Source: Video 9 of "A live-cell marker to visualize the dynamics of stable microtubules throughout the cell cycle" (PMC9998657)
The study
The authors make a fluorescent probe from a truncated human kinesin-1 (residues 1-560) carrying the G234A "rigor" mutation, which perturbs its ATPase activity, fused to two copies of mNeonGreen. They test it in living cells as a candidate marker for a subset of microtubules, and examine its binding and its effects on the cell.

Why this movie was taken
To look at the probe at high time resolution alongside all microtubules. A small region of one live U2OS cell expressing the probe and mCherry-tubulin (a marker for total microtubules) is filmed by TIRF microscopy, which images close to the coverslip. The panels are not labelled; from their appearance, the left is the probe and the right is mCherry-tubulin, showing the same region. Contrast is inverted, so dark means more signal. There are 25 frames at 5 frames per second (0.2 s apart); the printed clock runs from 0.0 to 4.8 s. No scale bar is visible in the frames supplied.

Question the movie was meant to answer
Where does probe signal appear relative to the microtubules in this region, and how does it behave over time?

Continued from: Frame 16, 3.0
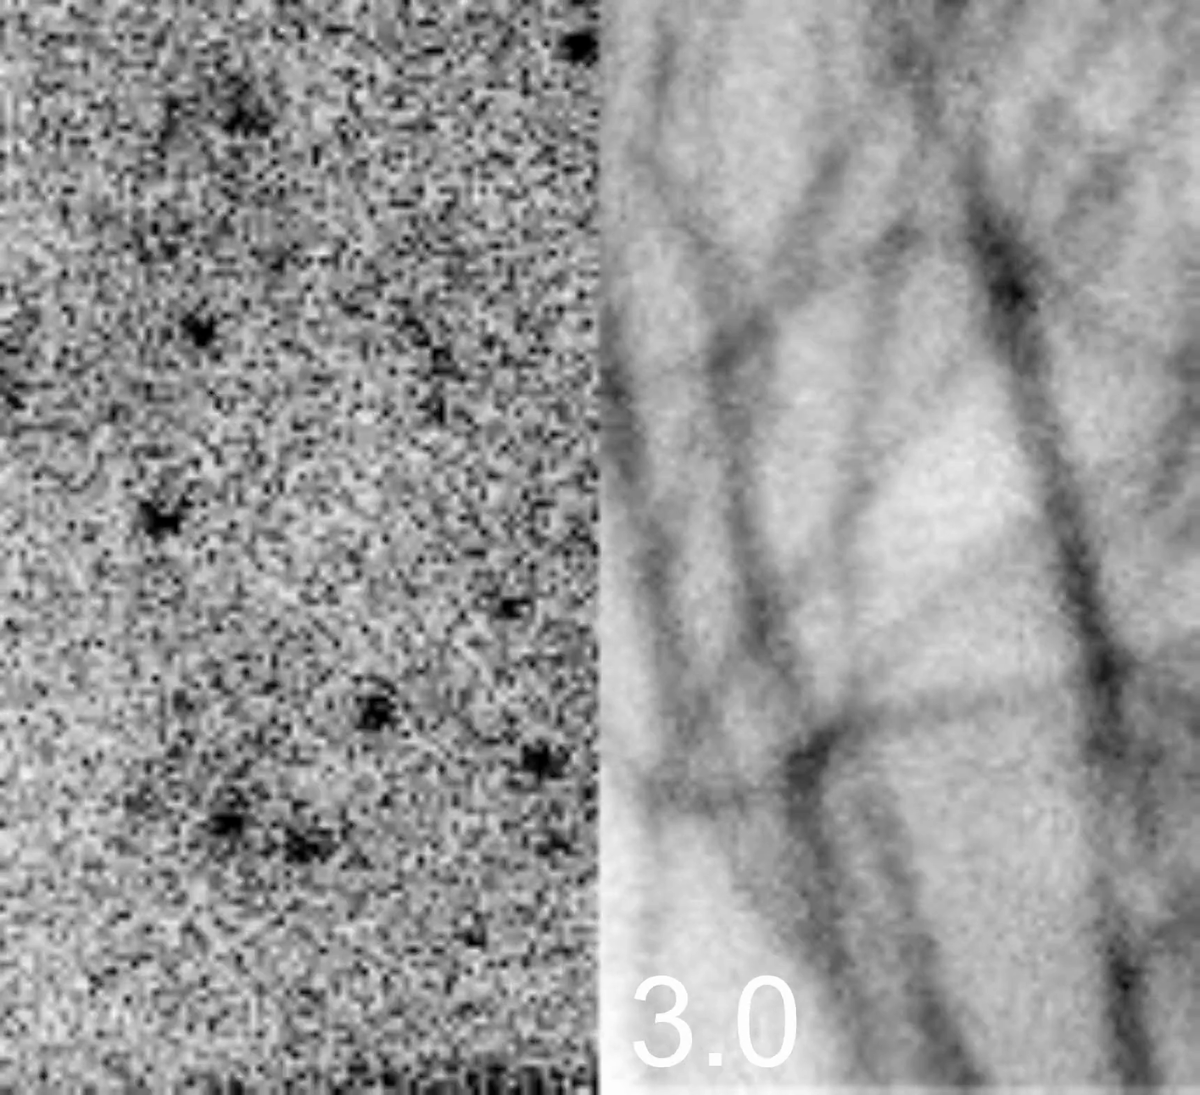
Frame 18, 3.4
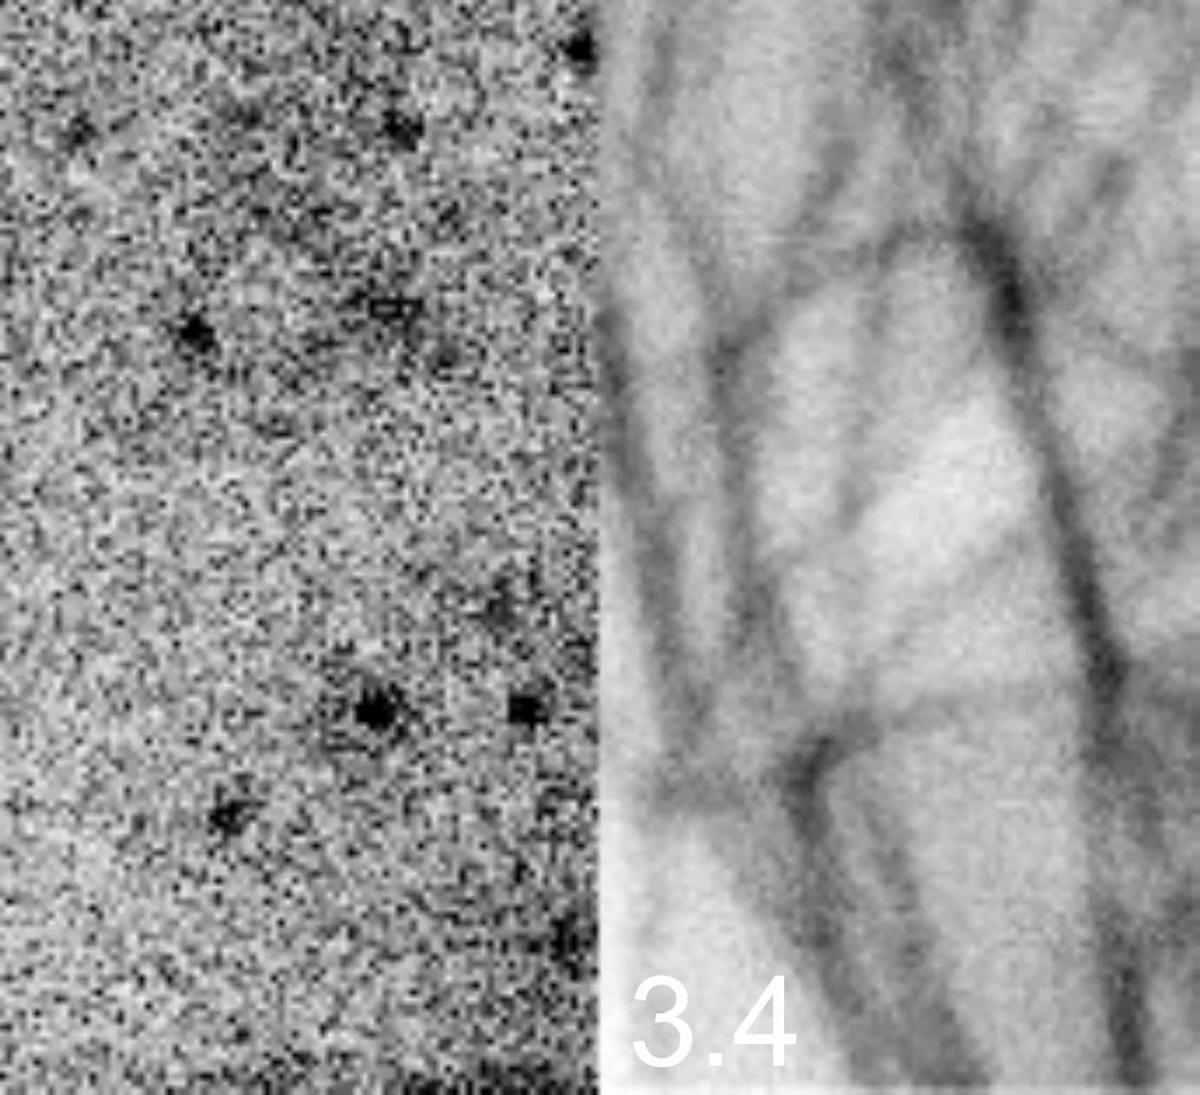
The probe continues to unbind and rebind with very unequal dwell times, and it returns to a site it had just vacated. The punctum that sat above the lower thick-track site gives way to diffuse signal at 3.2 s, then a compact spot at 3.4 s. That spot lies, within a small fraction of a spot width, exactly where the last remnant of the original cluster was lost by 2.8 s. A move from the 3.0 s position would need only about 1 µm/s, near kinesin-1's walking speed, so speed alone cannot exclude movement; but rebinding at a reusable stretch of lattice explains the matching position better and fits the expected rigor defect.

The lower curved-microtubule punctum is lost by 3.2 s, when another appears farther down, only to vanish by 3.4 s. The upper one holds, as do the puncta on the connecting filament and left paired strand; the right strand loses its punctum by 3.4 s. The connecting-filament signal is steady, as expected if the same probe stays bound. At 3.2 s the probe lands just below the dense crossing, with weaker signal at the crossing itself; both are blurred or faint by 3.4 s. The thick track just above the crossing leans sideways slightly, while most other filaments stay put.

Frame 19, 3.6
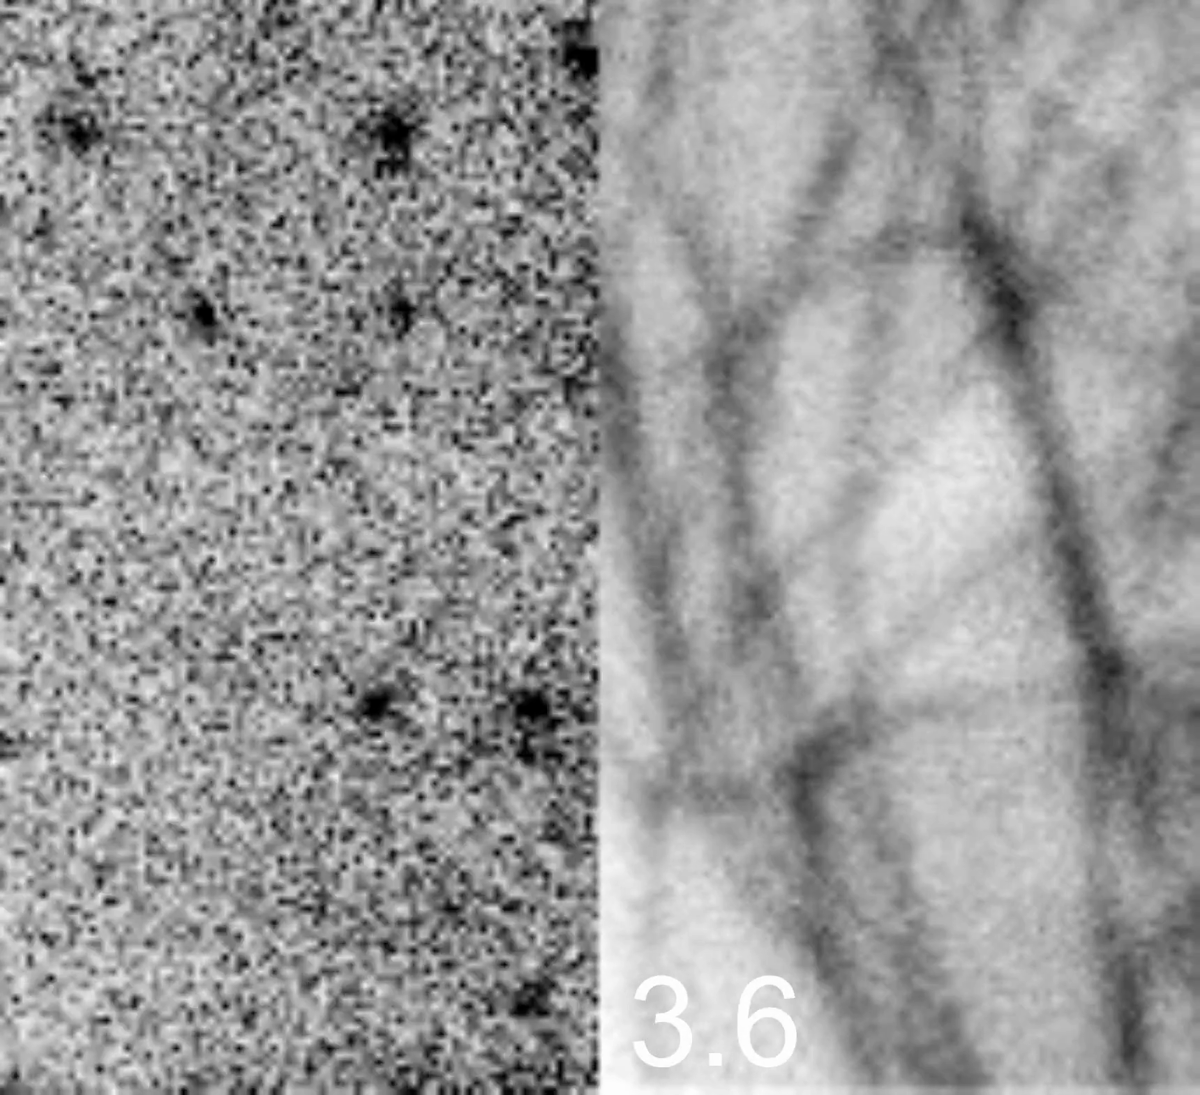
The probe keeps both binding and coming off, and one of its steadiest sites is now vacant: the punctum at the upper end of the left paired strand, held for about 3 s, is gone by 3.6 s while the strand itself stays put. Its connecting-filament neighbour remains at much the same strength. On the thick track, the compact punctum at the reoccupied cluster site holds its position, which favours landing and retention over a continuing run. Another punctum appears farther down that track.

At the dense crossing, the blurred signal becomes a small compact spot, perhaps a loosely held or nearby probe settling onto the lattice, or one replacing another. Signal also strengthens above the crossing and on the faint filament at the upper left. Near the junction of the oblique and curved microtubules, a punctum shifts by less than its own width along the oblique filament; localization noise, a short slip or replacement could each explain this.

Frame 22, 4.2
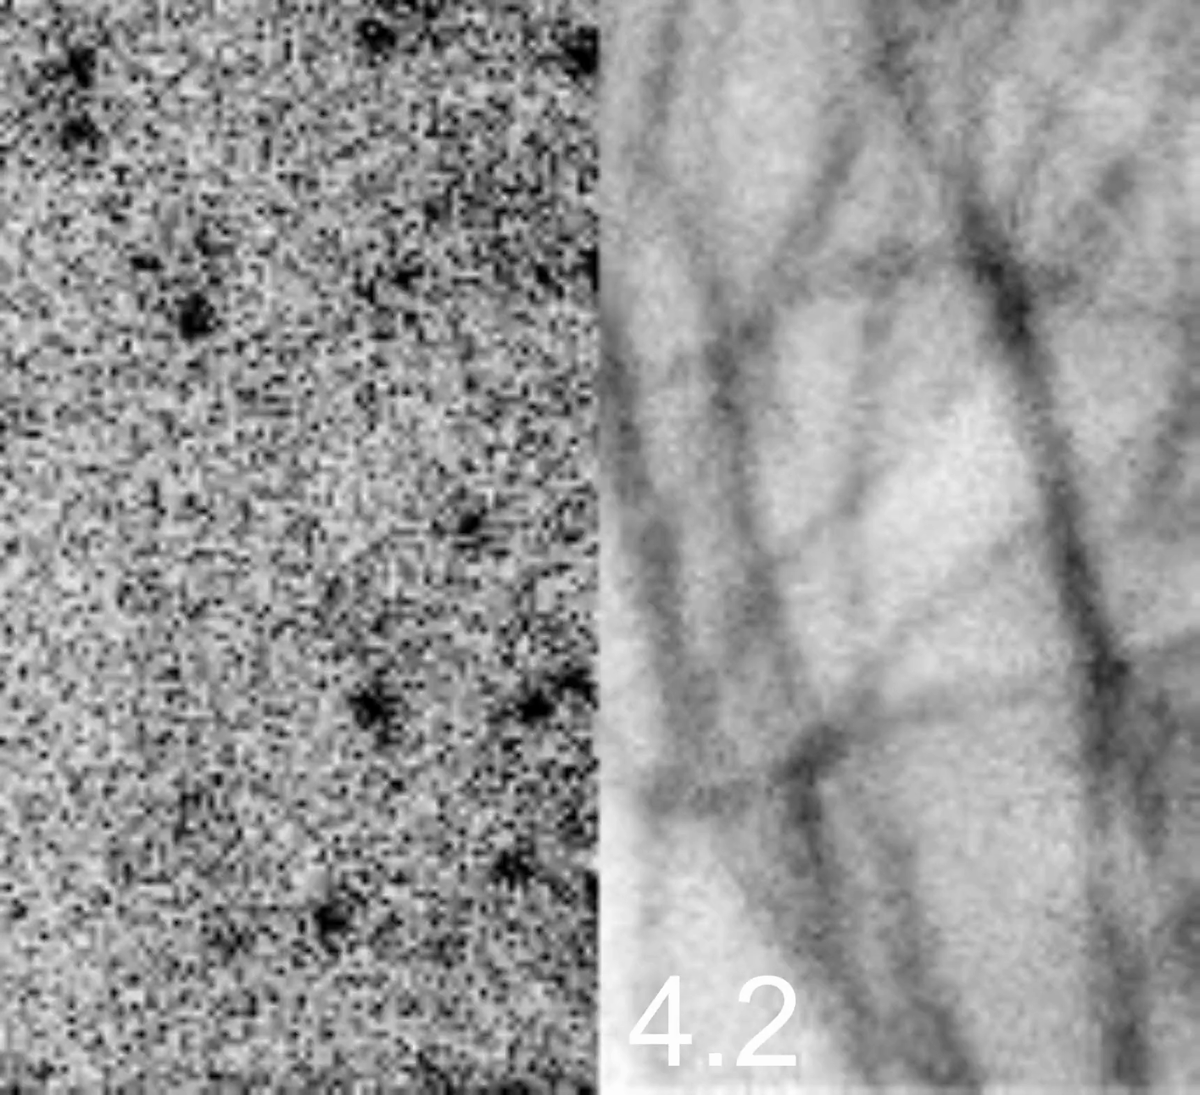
The probe continues to exchange on the microtubules, and new landings outlast several older sites. A second punctum lands on the faint upper-left filament by 3.8 s, beside the existing one, and both remain at 4.2 s. The right paired strand regains a punctum by 3.8 s; at 4.0 s it lies about one spot width higher, then stays there, so a short slip or replacement is possible but not a run. On the thick track, the lowest punctum is gone by 3.8 s; the compact one beside the side branch holds, and a neighbour joins it on that branch by 4.0 s. Two more land along the track by 4.2 s, so this bundle still has free binding sites. The punctum above the crossing is lost by 4.0 s, while one lands still higher and stays.

Near the oblique-curved junction, the punctum becomes diffuse at 4.0 s and compact again, in nearly the same place, at 4.2 s. Replacement by another probe, or movement of a loosely held one, could explain this. Signal at the dense crossing also becomes weak and diffuse as the thin filament arching to it starts to sink back, so local filament movement may contribute. The connecting-filament punctum persists without a directed run, which again fits impaired stepping.

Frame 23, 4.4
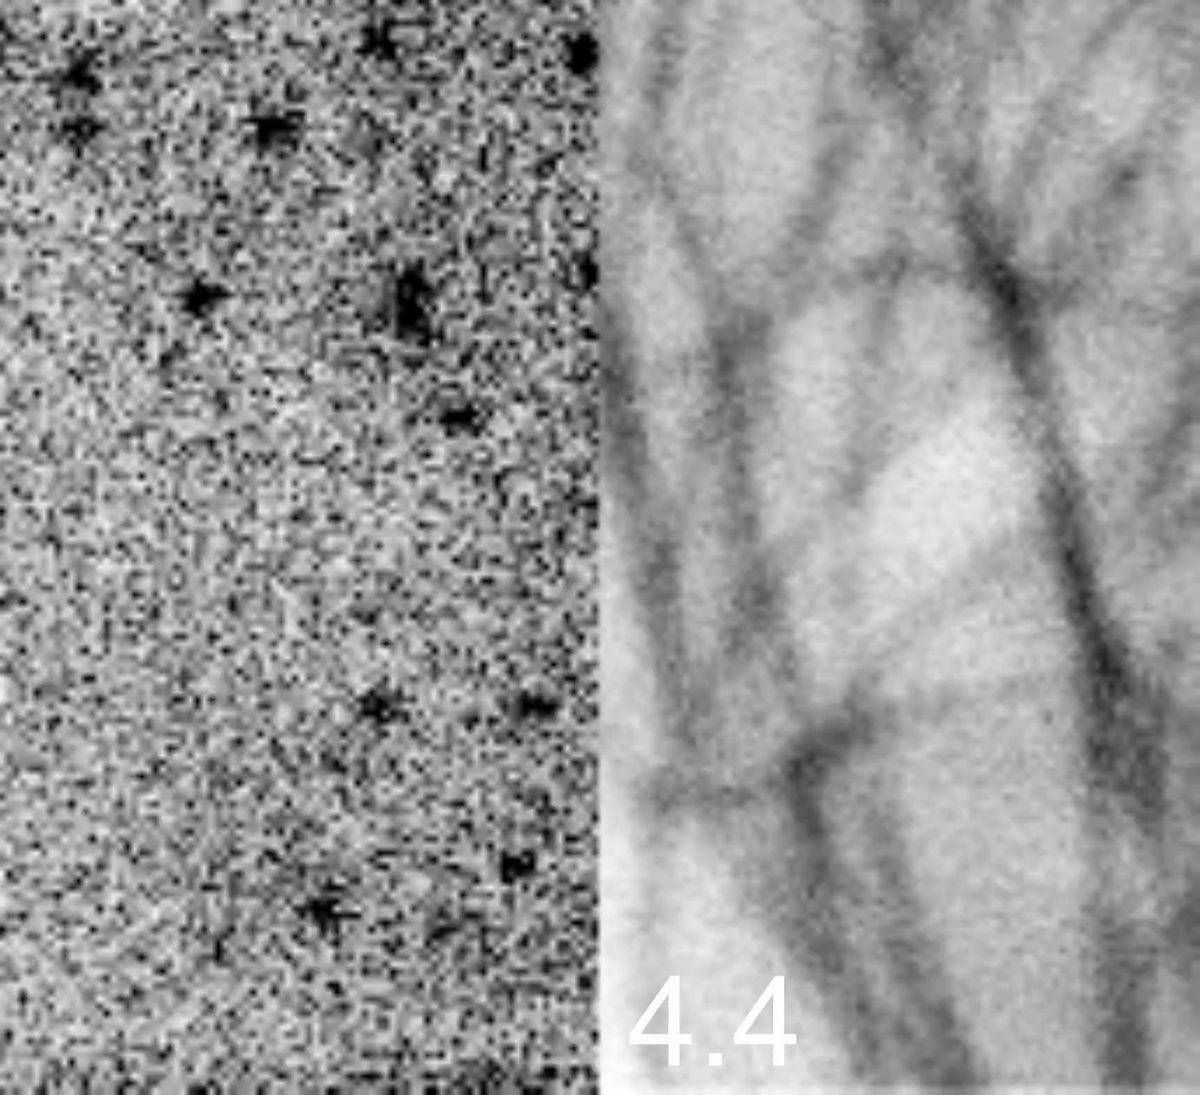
Probe loads back onto the dense crossing. The diffuse signal there becomes a strong patch drawn out along the thick track, longer than a single punctum, so probably two or more probes sit too close to resolve, although one moving during the exposure would look similar. The crossing has filled and emptied several times, which fits a reusable stretch of lattice supplied from an unbound pool.

Farther down the track, the recently landed punctum is lost while another appears between it and the crossing. On the earlier rough scale, a move between these sites would need about 4 µm/s, too fast for ordinary kinesin-1 walking, so separate loss and landing is more likely. The side branch also loses its punctum, while its neighbour on the track holds.

A new probe lands high on the oblique filament. The junction punctum below shifts only slightly, and the upper-left, connecting-filament and right paired-strand puncta stay put, as expected for rigor binding.

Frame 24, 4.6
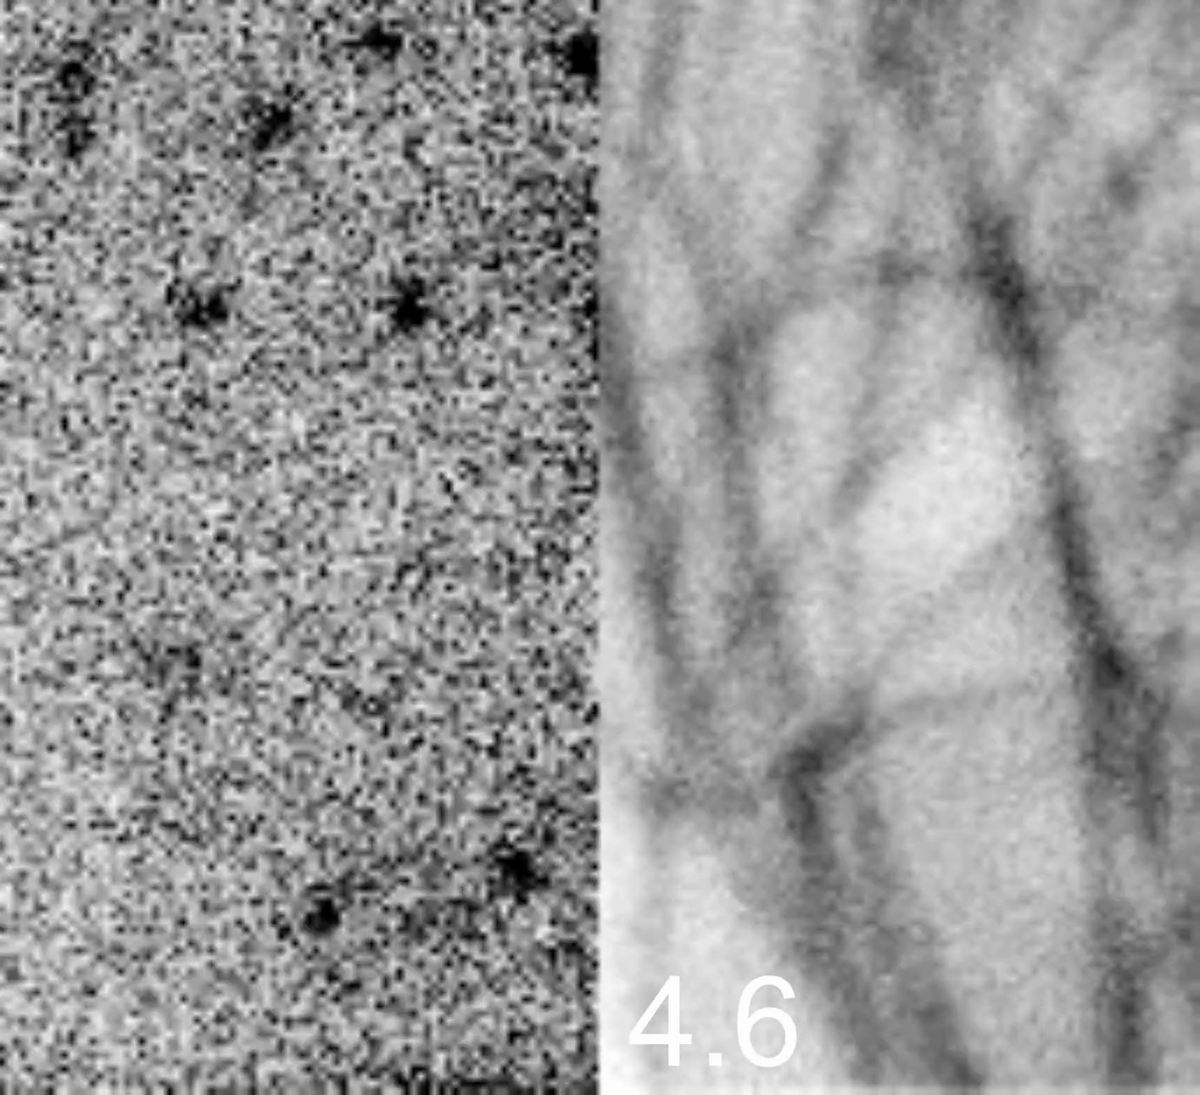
The probe leaves several sites together, so unbinding briefly outpaces landing on nearly stationary microtubules. At the dense crossing, the drawn-out patch shrinks to one compact punctum within its former extent. That fits two or more probes being reduced by unbinding or bleaching, but a single probe that moved during the earlier exposure and then settled would look similar.

Farther down the thick track, the newly landed punctum is gone after being visible for only one frame, and the one beside the side branch is lost too. The connecting filament also loses its punctum, so even one of the steadier sites releases or loses its fluorescence. Only weak, diffuse signal appears low on the curved microtubule, perhaps a brief or incomplete attachment.

The upper-left pair, the high oblique punctum, the right paired-strand punctum and one low on the thick track hold. The junction punctum shifts by less than its width, too little to call stepping. One interval of net loss cannot establish a trend.

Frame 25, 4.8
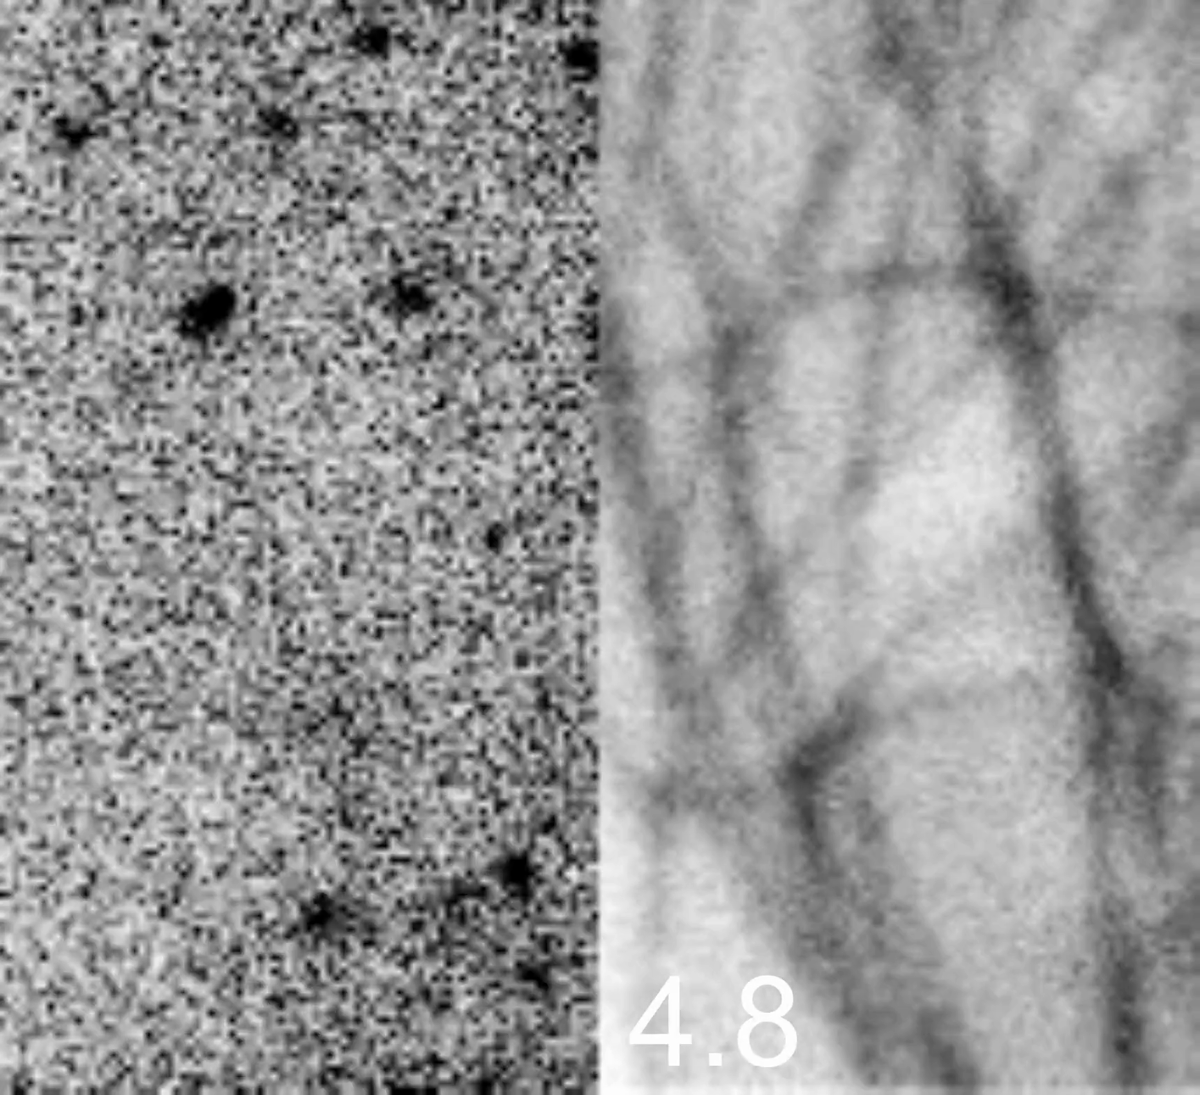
The probe loads onto a site that is already occupied while others thin out, so exchange continues to the last frame. At the oblique-curved junction, the punctum becomes stronger and elongates along the oblique filament, probably because a second probe binds beside the first. One of the upper-left pair is lost, the signals at the dense crossing and high on the oblique filament weaken, and the faint contact low on the curved microtubule does not persist. A weak punctum appears near the lower end of the thick track, while the one above it and the right paired-strand punctum hold; the microtubules barely move.

Over 4.8 s, the probe mostly forms scattered puncta on microtubules. Many show for a single frame, but the junction and upper paired-strand sites carried signal for about 3 s or more, without a clear sustained run. This fits rigor binding with ongoing exchange. Because many filaments carry probe at some point and no stability marker is shown, this region cannot establish a preference for long-lived microtubules.

